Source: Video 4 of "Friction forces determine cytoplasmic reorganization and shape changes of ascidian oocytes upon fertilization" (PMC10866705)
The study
The authors image oocytes of the ascidian Phallusia mammillata, with the chorion removed, before and after fertilization. They ask how the actomyosin cortex and the neighbouring cytoplasm relate to the shape of the egg, in particular at the contraction pole (CP), a region at the vegetal pole known from earlier work.

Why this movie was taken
It is part of the basic description of cortical actin in an otherwise untreated oocyte. One oocyte, injected with Utrophin-Venus mRNA, is shown in a single panel; green reports actin. Each frame is a maximum intensity projection of a confocal stack through the oocyte, with 16 s between frames according to the caption, at 16 °C. The first frame is labelled 'Unfert.' (unfertilized); later frames carry a clock, apparently minutes:seconds after fertilization, reaching 12:16, and stage labels in which CP means contraction pole. The animal pole appears to be at the top and the vegetal pole at the bottom, but the caption does not state the orientation. Scale bar 30 µm.

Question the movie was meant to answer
Does the distribution of actin at the oocyte surface change after fertilization and, if so, where and when, and how does this relate to the cell's outline?

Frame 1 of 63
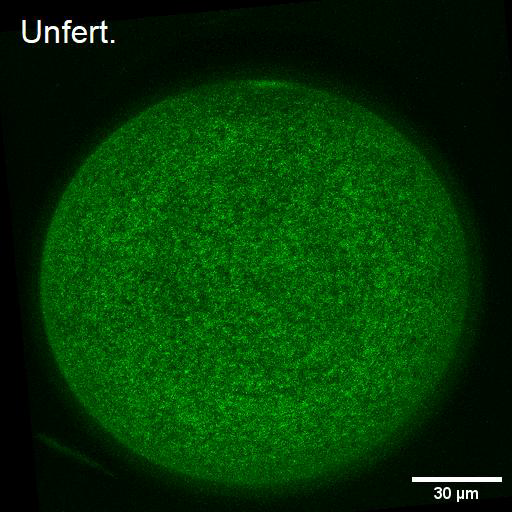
The cell is a *Phallusia* oocyte about 140 µm across, enclosed by a thin actomyosin cortex under its plasma membrane. Before fertilization, ascidian oocytes are known to wait in metaphase of meiosis I, with the spindle near the animal pole and a mitochondria-rich layer, the myoplasm, beneath much of the remaining cortex. In other work, sperm entry triggers a calcium signal; contraction of cortical actin toward the vegetal side then concentrates the myoplasm there (PMC8884010), and a contraction pole forms. Utrophin-Venus binds filamentous actin, so the movie can follow whether cortical actin is redistributed as the cell changes shape, although it does not report myosin activity or tension directly.

The oocyte is now unfertilized and in mechanical balance, which need not mean a slack cortex: in another unfertilized oocyte of the study, a laser cut at the animal pole made the actin layer spring open within 9 s. Its smooth, nearly round outline, slightly wider than tall, has no protrusion or constriction, and actin forms a fine mottled meshwork across the surface without a clear vegetal enrichment. Some of this even signal may be unbound probe in the cytoplasm, since the image is a projection. The one local exception is a short actin-rich arc at the presumed animal pole, probably the bright animal-pole patch the authors report in other oocytes, and possibly cortex specialised over the unlabelled meiotic spindle.

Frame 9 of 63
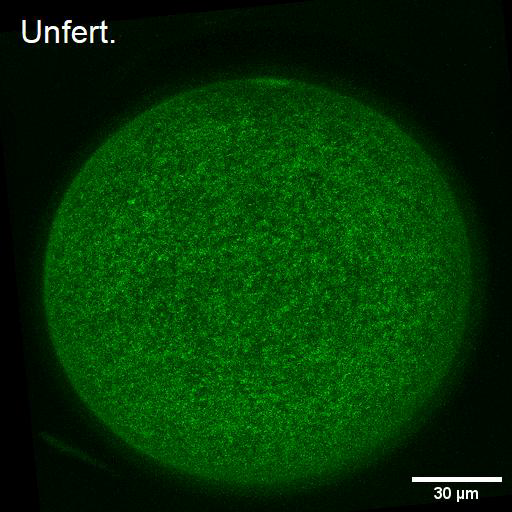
The oocyte is still unfertilized and stays in mechanical balance for about two minutes (eight intervals of 16 s). Its outline keeps the same smooth, slightly flattened shape, and cortical actin neither flows toward one pole nor gathers at the vegetal side. Utrophin-Venus only dims evenly, by about 7%, which bleaching would explain. This steady state is the baseline for the response to sperm: without the fertilization signal, the cortex shows no spontaneous large-scale contraction on this timescale.

The actin-rich arc at the presumed animal pole persists in place, so it is a stable cortical specialisation and not a passing fluctuation, which fits the idea that it overlies the arrested meiotic spindle. The fine mottling elsewhere partly persists from one frame to the next and loses its pattern gradually, by about half in 45 s. It is therefore probably real cortical structure, renewed by filament turnover over tens of seconds, although detector noise and image compression contribute to what is seen.

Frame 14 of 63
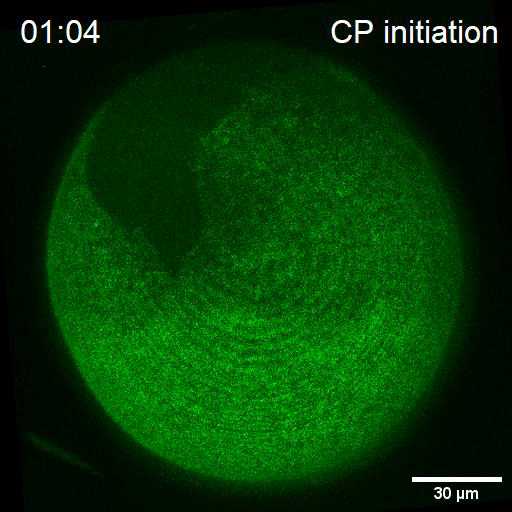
Fertilization has triggered a polarised contraction of the oocyte's cortex, which thins on the animal side and concentrates actin vegetally. The first sign, 16 to 32 s after fertilization, is a diffuse actin-poor patch on the animal half. It enlarges slowly until 00:48, then within one 16 s interval becomes a large, sharp-edged clearing reaching the animal pole, while Utrophin-Venus brightens over the vegetal half.

This sequence suggests local weakening, then a tensed, connected network pulling open and retracting, much as the cortex of another, unfertilized oocyte opened after a laser cut at the animal pole. Disassembly alone would not easily explain the crisp border or the vegetal gain. The patch may mark sperm entry, with calcium-activated myosin pulling, but neither sperm, calcium nor myosin is visible. The animal actin arc shifts away from the clearing and fades, consistent with being carried by moving cortex.

The oocyte also lengthens by roughly 8 µm and narrows by about 5 µm, mainly by bulging at the animal end, probably because contracting vegetal cortex pushes cytoplasm toward the weakened region. No vegetal protrusion is visible yet.

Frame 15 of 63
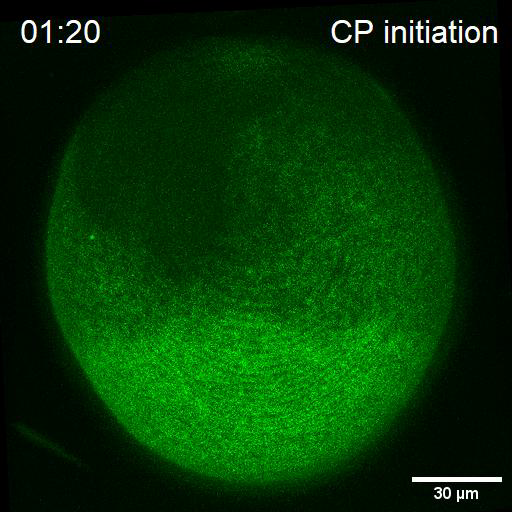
The oocyte's cortex keeps contracting toward the vegetal pole, and the response now spans the whole cell. In 16 s the one-sided clearing has merged into a broader actin-poor animal region, while Utrophin-Venus brightens further below the equator. Simultaneous animal loss and vegetal gain fit cortical flow that compacts the network, though local assembly could add to the vegetal signal. The fine concentric bands there probably come from projecting the stack, so they are not evidence of actin cables.

The clearing's once crisp border is now diffuse, as if the fast retraction has relaxed into graded thinning. A faint actin patch also appears at the animal pole, where the cortex was nearly bare. It may be new filaments assembling on exposed membrane, or the earlier arc returning; one frame cannot decide.

The vegetal flanks draw in slightly, giving the cell a mild taper, as expected if the actin-rich cortex is squeezing that half. The oocyte is still lengthening, by about 3 µm in this step, and narrows by a similar amount, so cytoplasm is still being pushed toward the thinned animal cortex. No vegetal protrusion has formed.

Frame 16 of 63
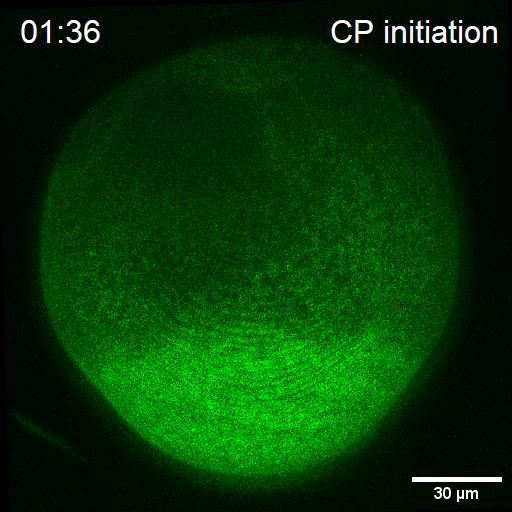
The contracting cortex is now compacting into a vegetal cap and reshaping the cell. In 16 s, equatorial actin dims on both flanks, while the upper limit of the actin-rich zone moves several micrometres toward the vegetal pole and the zone itself brightens. A boundary that advances with loss behind it and gain ahead supports cortical flow over assembly in place, although filament disassembly could help clear the equator.

The vegetal flanks flatten into a cone that meets the rounder animal half at soft shoulders, close to the edge of the actin-rich zone. This match suggests that tension is higher in the cap, probably through myosin II, and displaces cytoplasm toward the thinner cortex. Consistent with that, the equator widens by about 3 µm and the earlier lengthening gives way to slight shortening.

The faint animal-pole actin persists but is broader and more diffuse, which fits gradual new assembly better than the compact arc returning. No vegetal protrusion is visible yet.

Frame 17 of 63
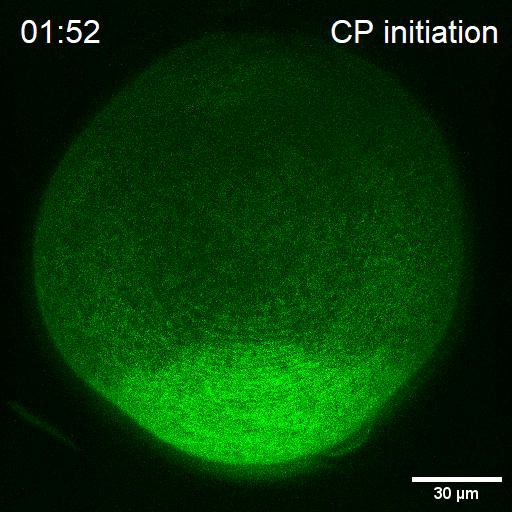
The oocyte's cortex keeps compacting toward the vegetal pole, and the actin-rich cap is getting smaller and denser. In 16 s its upper limit moves roughly 5 to 10 µm further vegetally, more at the flanks than at the centre, so the cap narrows while its Utrophin-Venus signal rises. Inward movement from all visible sides suggests a contracting, connected sheet, probably driven by myosin II, although local assembly may add actin.

The cell widens by about 3 to 4 µm and shortens by 2 to 3 µm, while the flanks beside the cap steepen into a broader cone. This fits cytoplasm being displaced from the tense cap into the softer equatorial region.

The animal cortex is now almost evenly actin-poor, and the patch at its pole has faded, which weakens my earlier suggestion of gradual new assembly there. A faint thin line appears just outside one flank of the cap; it could be membrane folding or lifting off as the cortex shrinks, but adhering debris is possible.

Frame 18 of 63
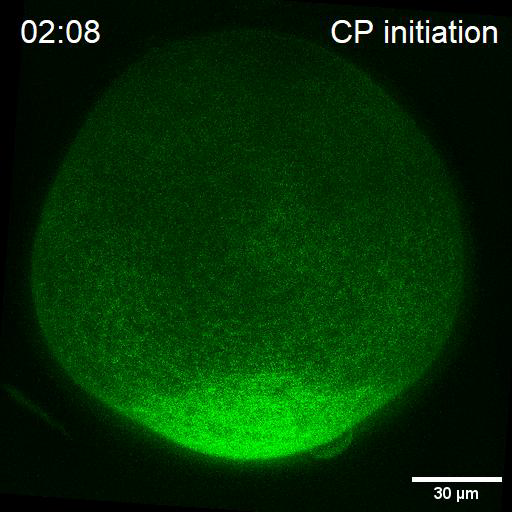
The contracting cortex keeps drawing into a smaller, denser vegetal cap. The cap's upper limit moves about 10 µm toward the vegetal pole in 16 s, with little sign of slowing, while Utrophin-Venus brightens most near the pole and dims where the edge has just passed. This again favours flow and compaction, probably driven by myosin II, although assembly could contribute.

The cell's widest level now lies closer to the cap, and the animal half tapers more. The vegetal flanks have flattened to nearly straight slopes leading to a blunt, actin-rich end. Cytoplasm displaced from the cap probably fills the softer zone just above it, and the blunt end may be the first outline of the contraction pole, but no neck sets it apart yet.

The thin line beside the cap is now a rounded, faintly outlined blister about 13 µm wide, slightly closer to the pole. Its rounding favours membrane lifting or blebbing from shrinking cortex over debris, without excluding attached material.

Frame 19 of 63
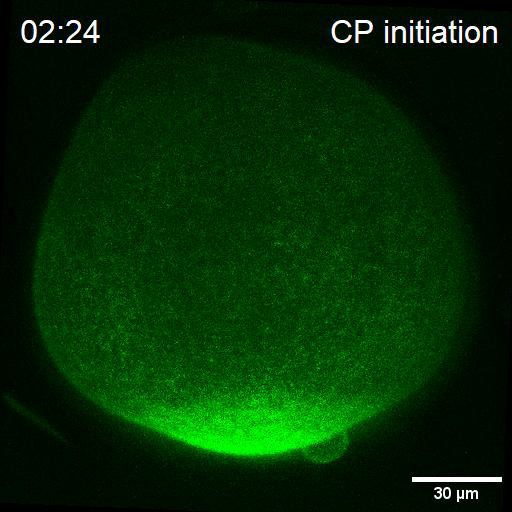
The vegetal cap is compacting further, and its actin is now piling up at the pole itself. Over 16 s the cap's upper limit retreats another 7 to 8 µm and Utrophin-Venus becomes steeply graded, densest in a thin crescent at the tip, though part of that sharpness comes from viewing the cap increasingly edge-on. The animal cortex stays actin-poor, so the network is not yet being rebuilt there.

The oocyte shortens by about 4 µm, mostly from the animal end, and widens slightly. The flanks beside the cap are now shallower slopes below broad shoulders, as expected if the tense cap flattens the vegetal side and displaces cytoplasm sideways. The pole is a low, blunt cone without a neck.

The blister grows to about 14 µm, bulges further and gains a clearer Utrophin-Venus rim, while dense cortex continues beneath its base. This strengthens the bleb interpretation: membrane probably detached from compressed cortex and is now assembling its own thin actin layer, as blebs do in other cells.

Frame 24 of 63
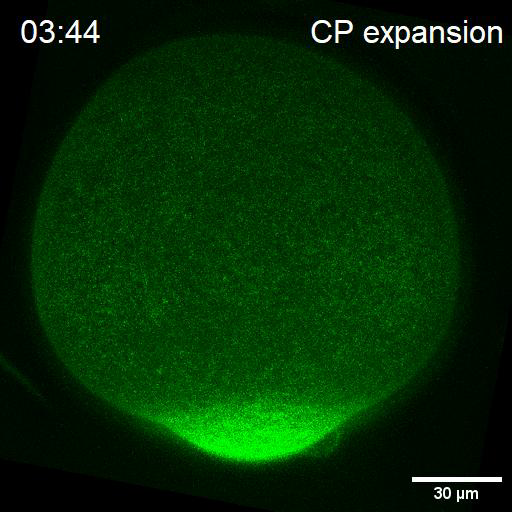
The oocyte has switched from drawing cortex together to pushing out a contraction pole. Until about 02:56 the cap narrows slowly as its flanks thin, far less rapidly than before, so cortical flow is nearly spent. The cell is then at its shortest and broadest. From 03:12, and clearly by 03:44, the vegetal tip rounds into a bulge, concave shoulders appear at the cap's edge, and the cell lengthens by roughly 5 µm while narrowing by about 3 µm. The animal half becomes rounder and is still the poorest in actin, but its Utrophin-Venus signal has begun to rise slightly, the first sign that the thinned cortex is being rebuilt.

The bulge forms exactly where Utrophin-Venus is densest. A uniformly tense cap should flatten, so cortical tension there may be falling, or the compressed myoplasm beneath may be buckling outward. Myoplasm is not labelled here, but in another oocyte of the study it folds under the vegetal cap at this stage. A contractile rim squeezing cytoplasm into the tip is also possible, but no separate actin ring is visible.

The bleb persists, then becomes fainter and shallower against the bulge, which suggests retraction or partial overlap by the growing pole.

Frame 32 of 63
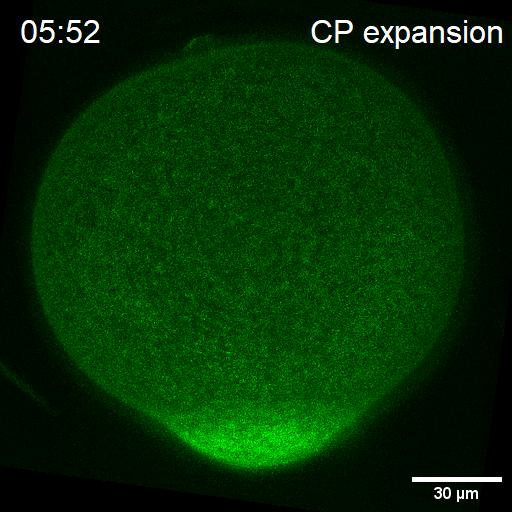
The oocyte is dismantling its dense vegetal actin and rebuilding the thinned animal cortex while the contraction pole persists. Utrophin-Venus in the cap falls steadily by about a quarter over these two minutes, leaving a thinner, patchier shell. Over the same time it rises by about 40% around the animal pole, which is becoming less distinct from the equator. The cap's upper limit does not move back toward the equator, so net disassembly in the cap and assembly on the animal side are likelier than backflow of cortex, and bleaching cannot explain opposite changes in one cell.

The bulge nevertheless deepens by about 2 to 3 µm relative to its shoulders, with cell length nearly constant. A pole that survives actin loss argues against dense cortex alone holding it out; it fits falling tension over a pole filled by myoplasm, perhaps buckled, although the myoplasm is unlabelled.

The vegetal bleb shrinks to a faint trace and is gone by about 05:36, probably retracted.

At the animal end, a faintly outlined protrusion about 8 µm wide becomes clear by 05:36 and grows by 05:52, on a slightly flattened flank. Its position and timing suggest the first polar body, meaning meiosis I is finishing, but without labelled chromosomes another bleb remains possible.

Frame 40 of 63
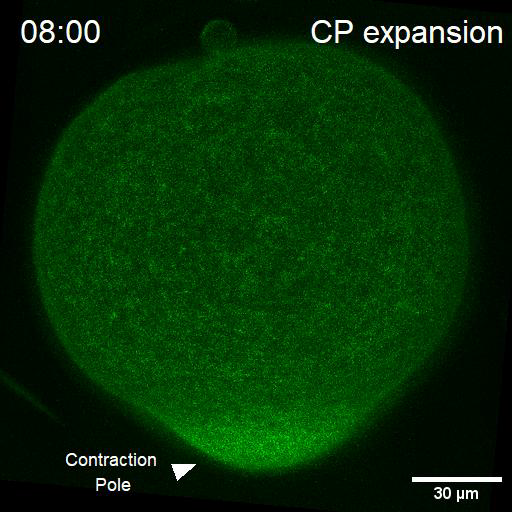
The oocyte is probably completing meiosis I at the animal pole while its contraction pole relaxes and broadens. The small animal protrusion becomes a dome by 06:24 to 06:40 and a nearly complete sphere by 06:56, then stays about 12 µm wide, with a thin Utrophin-Venus rim and a narrow base. Rounding at a constricted neck, without the later fading of the vegetal bleb, strengthens the polar-body reading. A contractile actin ring would normally pinch it off, but none is resolved, so separation cannot be confirmed. The flank beside it stays flattened, perhaps from local cortical tension.

The cortex around the animal pole keeps regaining actin until about 07:28 and is then about as bright as the equator, so the animal thinning caused by the contraction has largely been repaired, although the cortex as a whole remains dimmer than before fertilization.

At the vegetal pole, actin falls by another quarter, and the cap's edge blurs without a clear advance toward the equator. Continued net disassembly fits this best, perhaps with slight spreading. The bulge's concave shoulders soften into straighter slopes, while cell length and width hardly change. The pole is therefore widening into its surroundings, not extending further, as expected if cortical tension differences are fading over the unlabelled myoplasm.

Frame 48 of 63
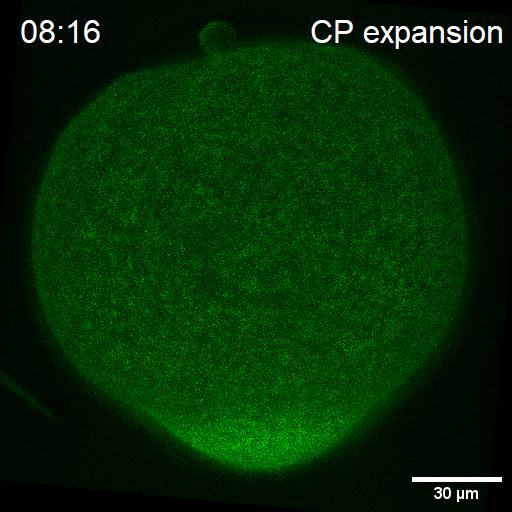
The oocyte is almost unchanged, because the movie's clock advances only from 08:00 to 08:16: the intervening frames hold one time point, so this is a single 16 s step. During the contraction phase the cap's edge moved 5 to 10 µm in one such step. Now its upper limit and the sloping vegetal flanks stay in place, so the fast, probably myosin-driven flow is over. The cap's Utrophin-Venus signal falls by about 4%, the same slow rate as in the steps before, which fits continuing gradual disassembly.

The animal cortex is no longer depleted: its signal is about equal to that of the equator, with no zone of retreating vegetal actin between them, as expected if it was rebuilt in place. The presumed first polar body keeps its size and its place beside the flattened flank, which fits a stable extruded body better than a transient bleb, although 16 s adds little evidence and its separation from the oocyte remains unresolved.

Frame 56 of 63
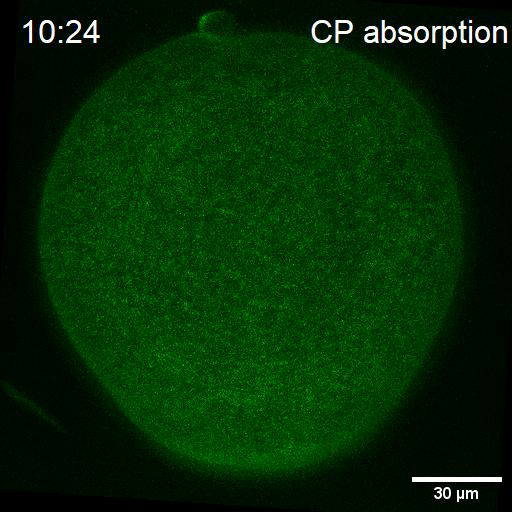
The oocyte is absorbing its contraction pole while the dense actin that marked it disappears. Utrophin-Venus in the cap falls gradually until about 09:04, then faster, leaving only a faint vegetal rim by 10:08. The distinct tip merges over the same period into a broad, blunt vegetal end. This fits net disassembly removing the local tension difference, letting the unlabelled myoplasm spread, though an active squeeze could help.

The cortex is meanwhile becoming polarised again. Around the animal pole it loses nearly a fifth of its signal by about 09:20, while signal at and below the equator dips until about 08:48 and then recovers. From about 09:20, slightly stronger actin appears on the vegetal flanks above a dimmer zone bordering the cap. That gap favours fresh assembly over backflow, and the fine actin pattern there shows no net slide toward the vegetal pole, but the contrast is weak.

The oocyte also lengthens by roughly 6 µm and narrows by about 4 µm, and its flattened animal flank rounds out. Simple relaxation toward a sphere would not predict this elongation, so tension is probably rising elsewhere, perhaps in the zone below the equator.

The presumed polar body keeps its size and place while its outer actin rim brightens. That further supports a stable extruded body, but separation remains unresolved.

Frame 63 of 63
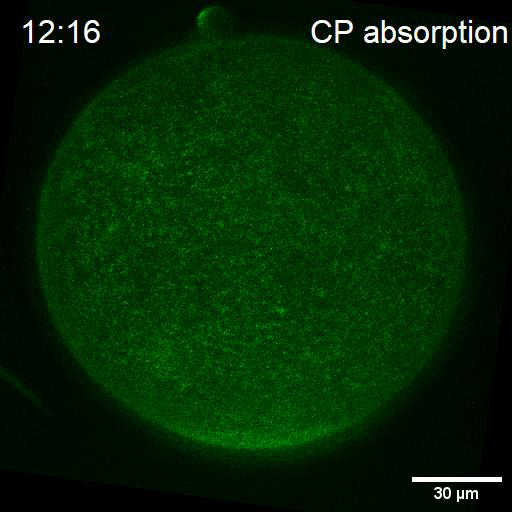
The oocyte finishes absorbing its contraction pole as a second actin-rich zone closes on the vegetal pole. The stronger actin noted on the flanks moves poleward, covering the vegetal end by 10:56 and peaking there at 11:12, about 35% above the low reached at 10:08. Its upper limit then retreats toward the pole and it dims, leaving a thin crescent from 11:44, partly sharpened by edge-on viewing. The zone advances about 15 µm in the 32 s before 11:12, yet the fine actin pattern on the visible face hardly shifts, which favours a travelling wave of assembly over bulk cortical flow. Surface contraction waves in starfish oocytes are moving bands of myosin contractility (PMC5636809); Rho and myosin are not visible here, but in another oocyte of the study myosin II rises at the vegetal pole together with a second actin rise.

The vegetal end retracts fastest from 10:56 to 11:28, after the zone reaches it. The cell shortens by about 7 µm, widens by 2 to 3 µm and becomes nearly round, as expected if renewed tension pushes cytoplasm and the unlabelled myoplasm back. Passive relaxation after actin loss alone therefore looks incomplete.

Elsewhere, Utrophin-Venus becomes coarser, with small bright foci, probably reflecting a reorganising cortex. The presumed polar body persists with its actin rim, its separation still unresolved.

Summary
The oocyte's actin cortex works as a connected contractile sheet, and fertilization converts it from uniform and balanced to strongly polarised. Before fertilization, actin is nearly even and the cell almost round. From about 00:16 an off-centre animal region loses actin, and by 01:04 it opens abruptly into a large clearing. Until about 02:24 actin flows and compacts into a shrinking vegetal cap, probably pulled by myosin II, while the vegetal side flattens and the cell broadens. From 03:12 a contraction pole bulges from the cap. It persists as cap actin dims, so something besides dense actin, perhaps the unlabelled myoplasm, must help shape it. Meanwhile the animal cortex is rebuilt, matching the equator by about 07:28. A small body emerges at the animal pole from about 05:36 and is spherical by 06:56. It is probably the first polar body, which supports the assumed orientation. After 08:16 the animal cortex thins again, the cap's actin fades, a second actin-rich zone closes vegetally, and the pole is absorbed; the cell is nearly round by 12:16.

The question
Yes, actin distribution changes after fertilization, and this movie shows clearly where and when. Actin is nearly even in frames 1–9, lost from the animal side in frames 14–15, and concentrated in a vegetal cap by frame 19. In frames 24–40 the cap dims while animal actin recovers; by frame 56 the cap has almost gone, and a second rise, strongest in frame 59, leaves a thin vegetal crescent by frame 63. The link to outline is only partly answered. Cap compaction accompanies vegetal flattening (frames 16–19), and the pole later bulges exactly there, but it keeps deepening as actin falls (frames 24–32). Timing and place therefore match, while cause remains open in this movie: tension, myosin and myoplasm are not shown, only one oocyte is followed, and edge-on projection exaggerates polar brightness. Other oocytes of the study narrow it. Latrunculin B or constitutively active myosin phosphatase prevents the pole, so actomyosin is needed; a centrifuged oocyte with displaced myoplasm still gathers actin on one side but forms no pole, so an actin cap alone is not enough.

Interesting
1. The animal cortex opens off-axis, with a sharp edge, within one 16 s step at 01:04. The clearing may mark sperm entry, where local weakening lets a tensed network retract. The opening is clear, and a laser cut at the animal pole of another, unfertilized oocyte opened the actin layer within 9 s, so the cortex is under tension beforehand; the sperm link is a guess. Labelled sperm with calcium and actin imaging would test it.

2. A second actin-rich zone moves down the flanks from about 09:20 and reaches the vegetal end by 10:56, just before the pole retracts fastest. It could be a meiotic surface contraction wave that drives absorption. The fine actin pattern does not slide with it, which favours a wave of assembly, and in another oocyte myosin II rises with the second vegetal actin rise. The mechanism is still unknown. A Rho reporter, and timed myosin or Cdk1 inhibition, would test it.

3. A rimmed blister grows beside the compacting cap from about 01:52 to 02:24 and is gone by about 05:36. It is probably a bleb, in which membrane detaches under cortical compression. Debris is unlikely but possible. The vegetal surface also lifts in an oocyte with reduced myosin activity, so strong contraction may not be needed. A membrane marker with actin, plus altered ezrin-type membrane–cortex attachment, would test it.

